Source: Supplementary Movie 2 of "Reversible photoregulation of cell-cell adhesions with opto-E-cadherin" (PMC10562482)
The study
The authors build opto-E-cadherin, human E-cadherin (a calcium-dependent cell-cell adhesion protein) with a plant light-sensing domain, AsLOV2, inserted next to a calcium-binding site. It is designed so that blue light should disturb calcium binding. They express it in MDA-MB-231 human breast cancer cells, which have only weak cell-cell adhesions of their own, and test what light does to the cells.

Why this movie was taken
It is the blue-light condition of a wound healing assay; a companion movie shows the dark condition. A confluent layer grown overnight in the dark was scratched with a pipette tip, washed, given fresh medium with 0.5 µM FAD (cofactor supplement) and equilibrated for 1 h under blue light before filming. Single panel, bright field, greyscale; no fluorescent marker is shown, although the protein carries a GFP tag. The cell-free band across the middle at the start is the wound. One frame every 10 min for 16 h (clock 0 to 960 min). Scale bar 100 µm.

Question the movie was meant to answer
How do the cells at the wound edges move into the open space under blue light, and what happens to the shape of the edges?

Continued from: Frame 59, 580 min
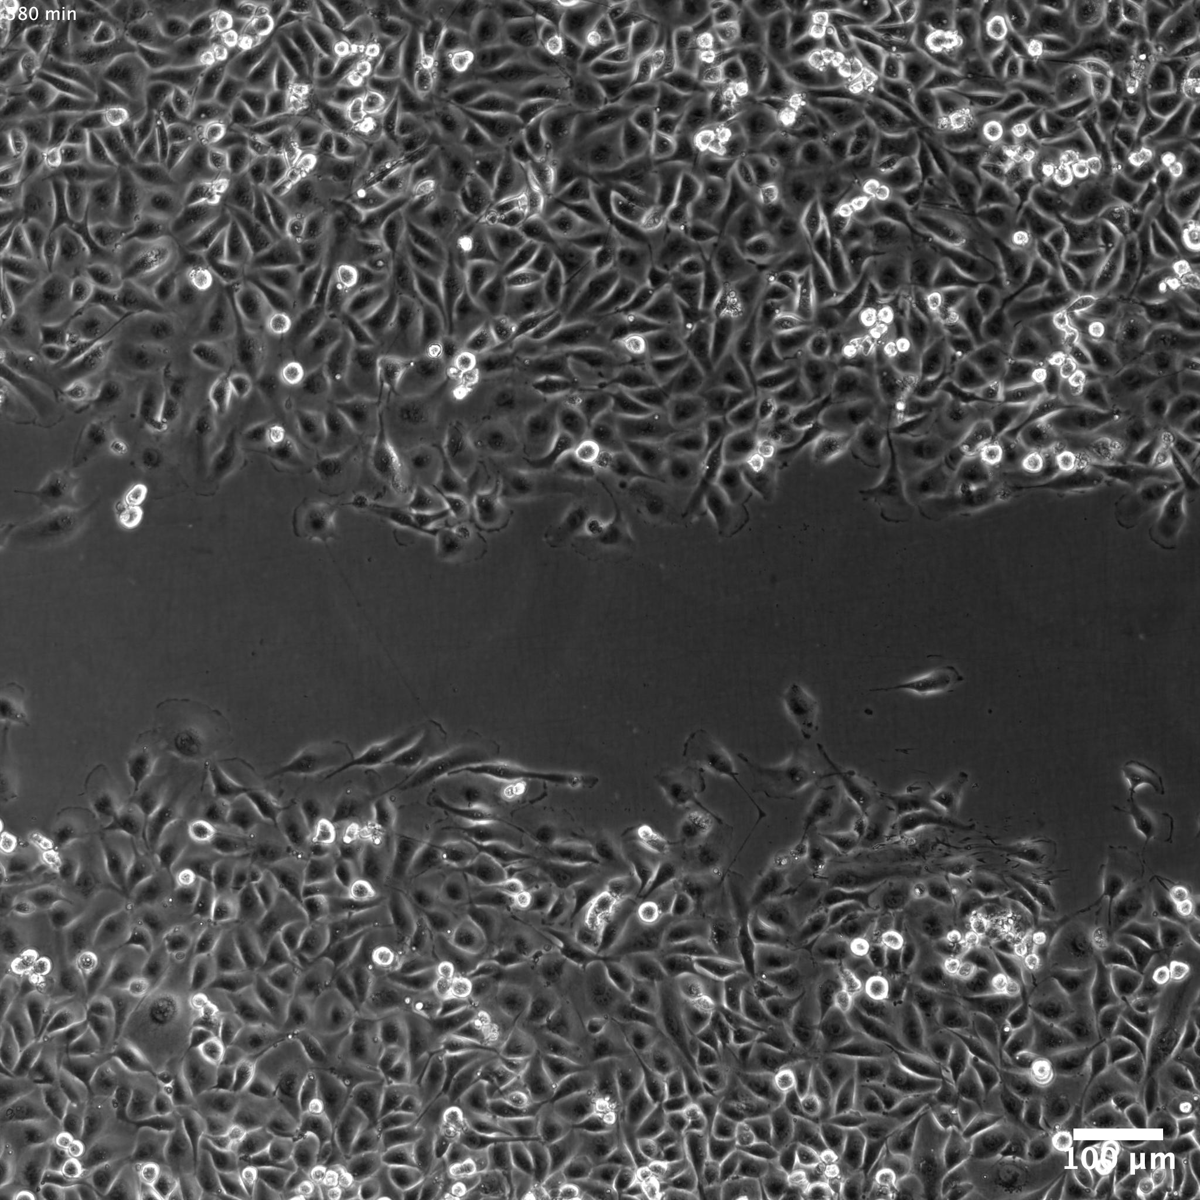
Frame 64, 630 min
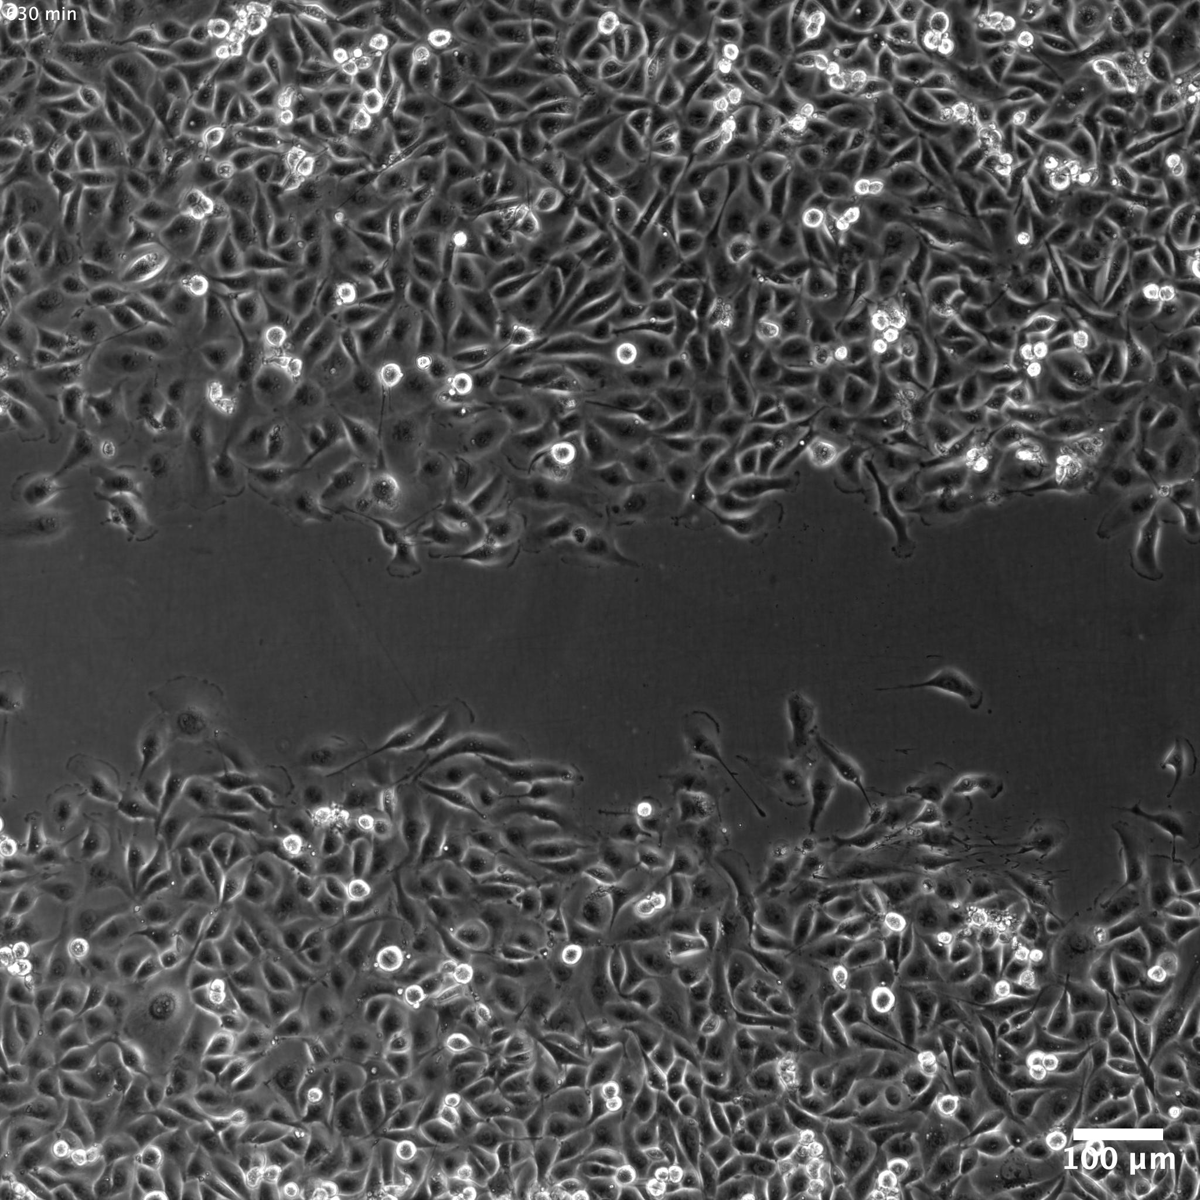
The edge cells keep resolving into separately polarised crawlers, while most of each margin follows by only about 15 to 25 µm. The thin-necked cell on the upper margin draws its rear forward and loses its broad fan, becoming a narrow rod. Its tip gains roughly 40 µm, its rear still reaches the sheet, and bare substrate flanks it, so it takes no neighbours along. Such an isolated advance again fits weak E-cadherin coupling.

The lower leader's fan gains about 20 µm while its straight tail's tip stays fixed, apparently on bare substrate clear of neighbours. Slow release of substrate adhesions therefore probably holds its rear, and my earlier uses of tails as signs of cell-cell coupling need caution.

The upper-left bright pair flattens into two small adjacent cells, supporting mitosis. The lower-right daughters both shift about 40 µm along the wound and remain separate. The free gap cell likewise steers along it, its fan advancing about 25 µm while its tail lags. Without neighbours, forward direction remains poorly maintained.

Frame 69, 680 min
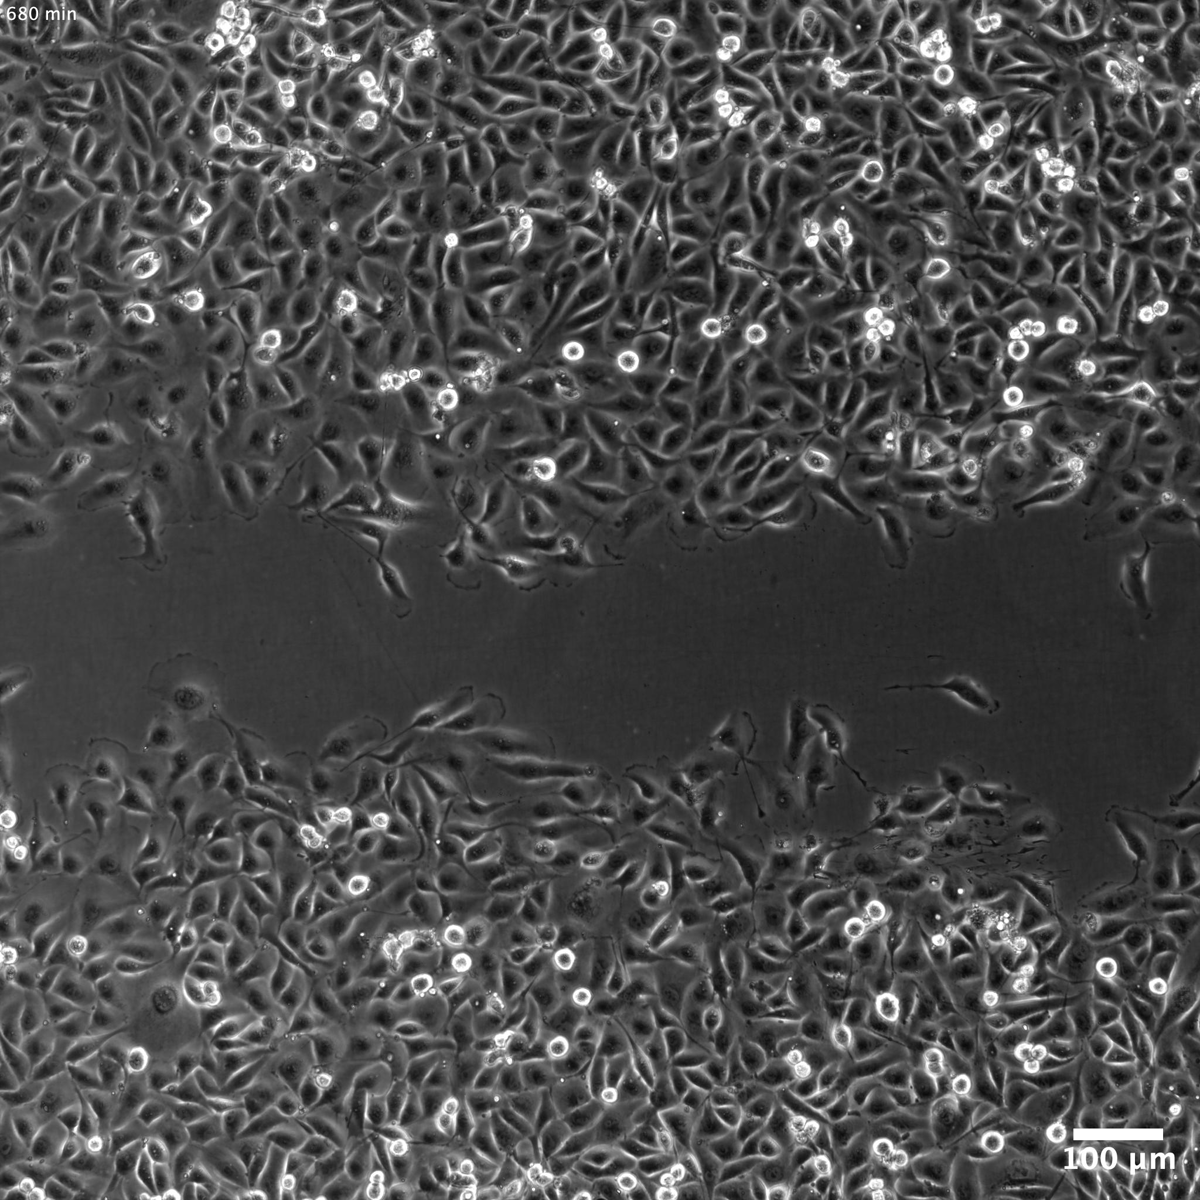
Single cells still make the fastest advances, while most of the two margins creep in by about 10 to 25 µm, fitting weak lateral coupling under blue light. In the upper-left lobe, one cell draws itself into a narrow crawler and carries its front about 40 µm out on a thin neck. Near the right end of the upper margin, another cell gains about 45 µm, its rear thinning to a fine tail. In both cases, neighbours stay behind.

The lower leader swings sideways about 30 µm while its tail tip stays fixed, so persistent substrate adhesion probably anchors and steers it. The elongated cell near it moves forward about 45 µm and draws level with an advanced cell.

The rod-like upper cell gains little and shortens as the margin catches up, so individual leads can be temporary. The free gap cell narrows its fan and slows. Several cells inside the upper sheet newly round up, probably for mitosis, but no division is yet clear.

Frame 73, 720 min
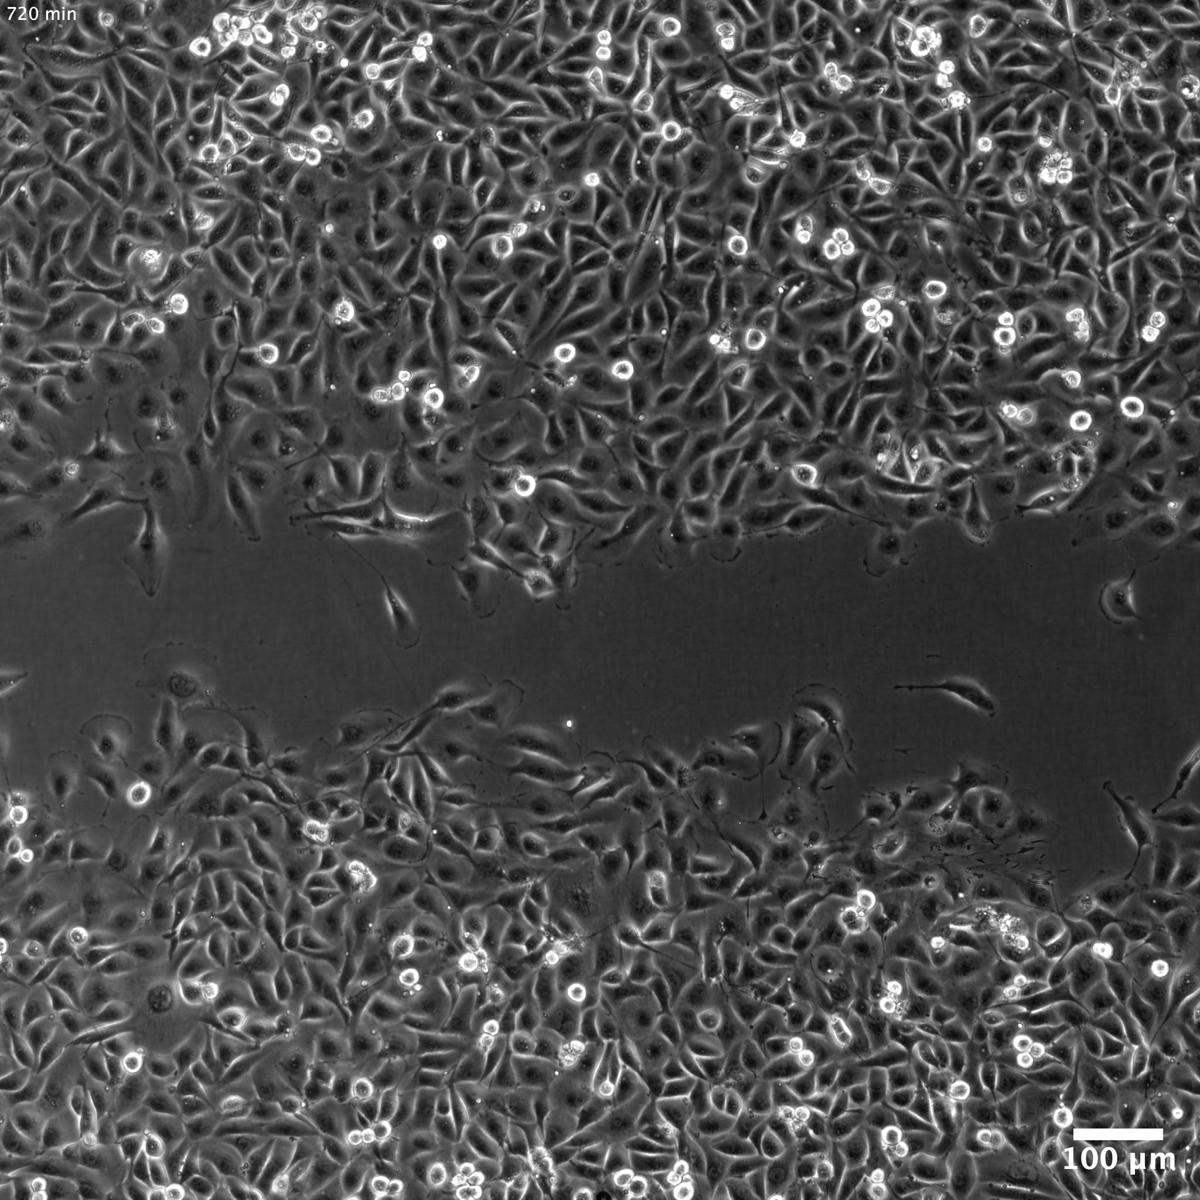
Two advanced cells now leave the upper sheet, adding to the evidence for weak coupling. The narrow crawler on the left carries its body clear and its front about 35 µm farther out, within roughly 60 µm of the opposite sheet. A fine, straight strand, probably a retraction fibre, still trails behind it, while the cells it left lie stretched along the edge. The leader near the upper sheet's right end loses its thin neck, rounds into a crescent and turns its fan sideways along the wound. Release therefore frees a cell without fixing its direction.

Farther left, one daughter of the lobe cell that divided earlier is now a slender crawler of its own, regrowing a pointed fan and gaining about 30 µm straight across. Its sister crawls the other way along the upper edge, and their tails still meet at one point, perhaps a contact left over from division. The rod-like cell nearer the centre of the upper margin instead broadens and gains only about 10 µm, so its lead is lost.

The free gap cell stays polarised but barely moves, and the lower leader swings toward its neighbours on its fixed tail. The continuous margins add only about 10 to 20 µm.

Inside the upper sheet, at least one rounded cell becomes two bodies that begin to flatten, supporting mitosis there.

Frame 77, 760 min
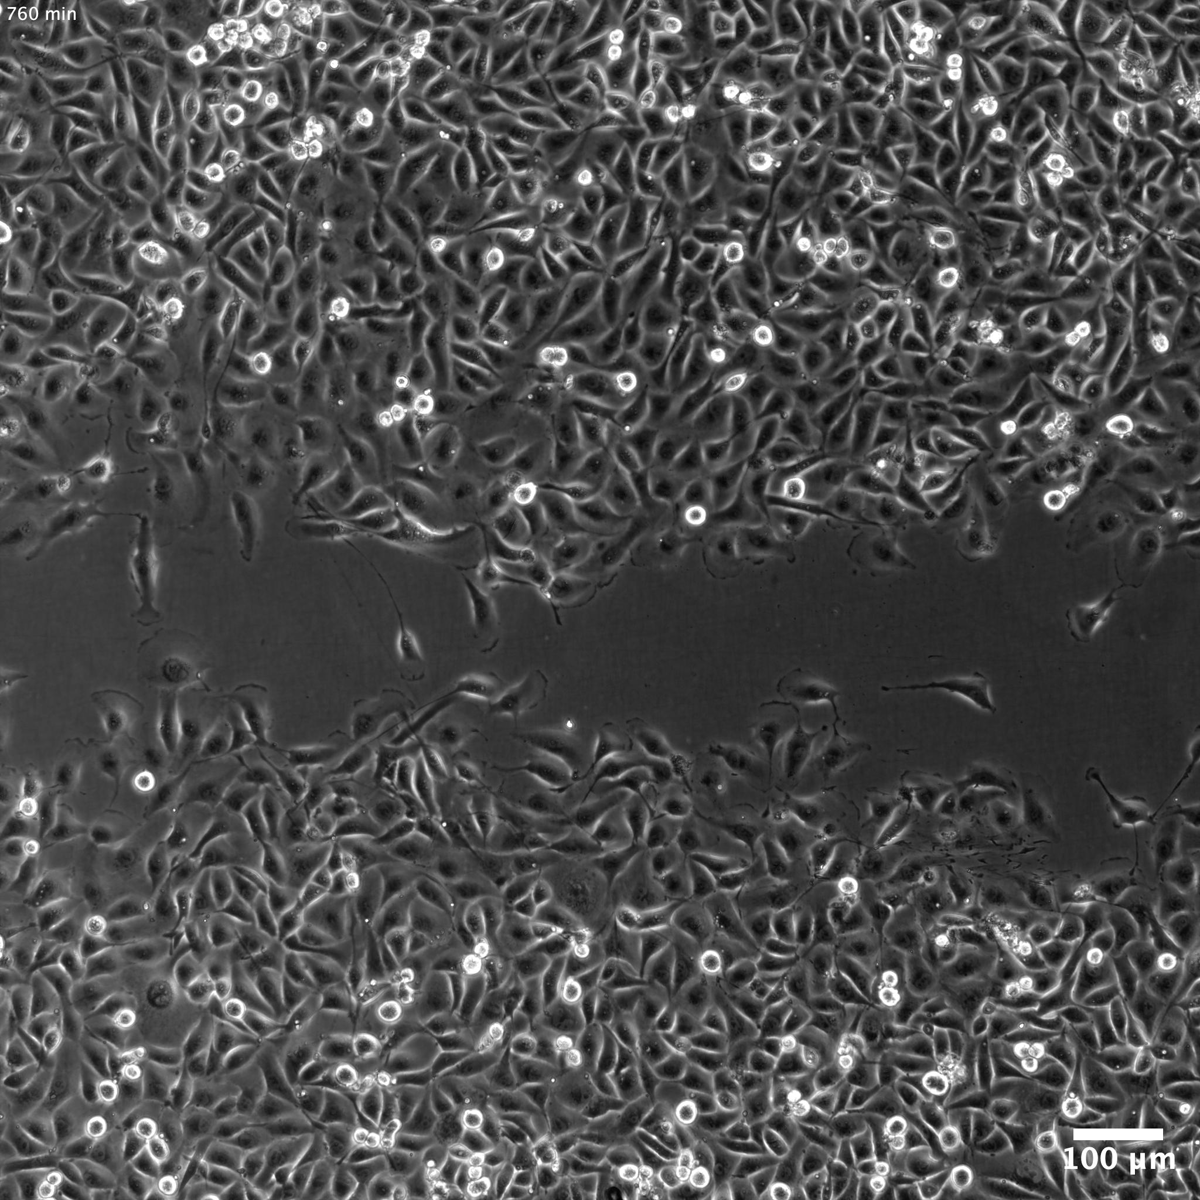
Individual cells now nearly bridge the wound, while the continuous margins gain only about 5 to 20 µm. The crawler freed from the left of the upper sheet moves roughly 35 µm straight across, its long strand still trailing, and ends within about 20 µm of the opposite sheet. The slender daughter cell farther left gains about 30 µm toward a lower cell's lamellipodium, its tail still joined by a thin strand to its sister at the upper edge. Near the crawler, another upper cell narrows and advances about 40 µm without drawing out its neighbours. These parallel solo advances again fit weak coupling under blue light.

Leaders still steer differently: the upper-right escapee regains a pointed shape and moves about 35 µm obliquely, a thin tail reaching back toward the sheet, while the free gap cell scarcely moves.

A cell at the upper margin rounds within 20 minutes, probably for mitosis. A round cell deeper in that sheet turns ragged within 10 minutes, then shows two lobes among the blebs. A violently blebbing cytokinesis would give that shape, although death is not yet excluded.

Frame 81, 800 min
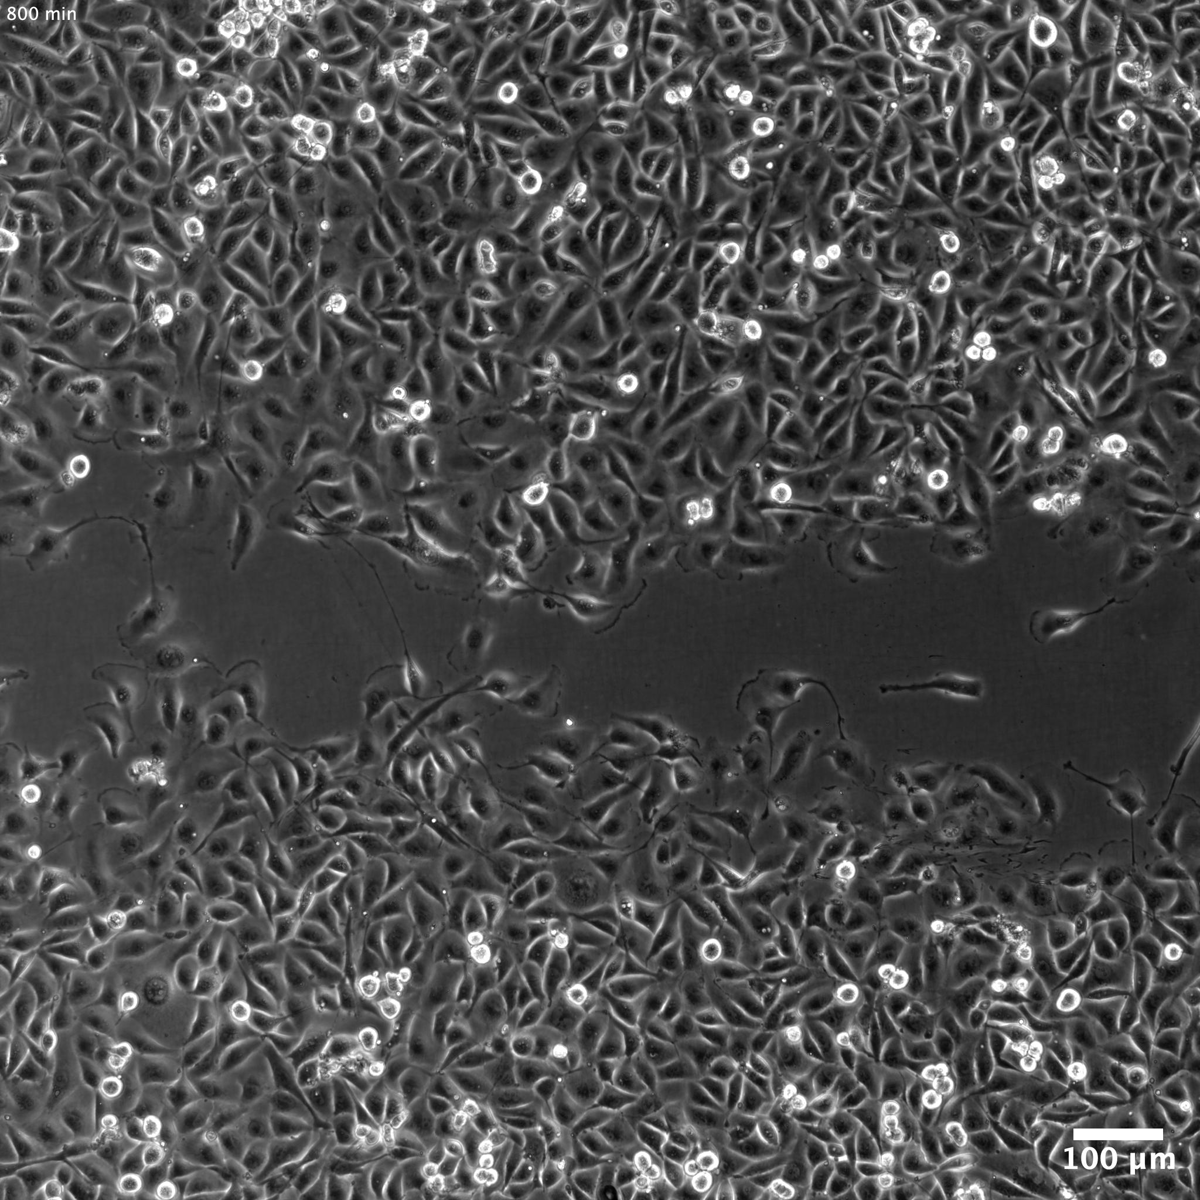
Individual cells now close the wound at two places on the left, well ahead of the sheets behind them, as expected if blue light leaves cells too weakly coupled to pull followers along. The crawler freed from the left of the upper sheet gains roughly 35 µm and slips in among cells protruding from the lower edge, its straight strand still trailing. The slender daughter cell farther left moves its body about 50 µm, broadens and appears to touch the lower cell. A long, bent strand runs from its rear to a fixed corner near the upper margin and on to its sister cell, so the two products of one division are still joined while crawling apart. The narrow upper cell near the crawler also comes free, ending rounder with bare substrate around it. The continuous margins gain only about 0 to 15 µm.

On the right, where free space remains, the upper escapee shifts about 40 µm mainly along the wound, trailing a tail. A second lower crawler with a long, arching tail shifts about 30 µm along it, beside the leader on the fixed straight tail. The free gap cell barely moves.

One rounded upper-margin cell becomes two bright bodies, probably dividing despite some blebbing. Another breaks into irregular bright pieces; the deeper cell that did so earlier has now become two smooth bodies, so a blebbing division is the likelier reading here too.

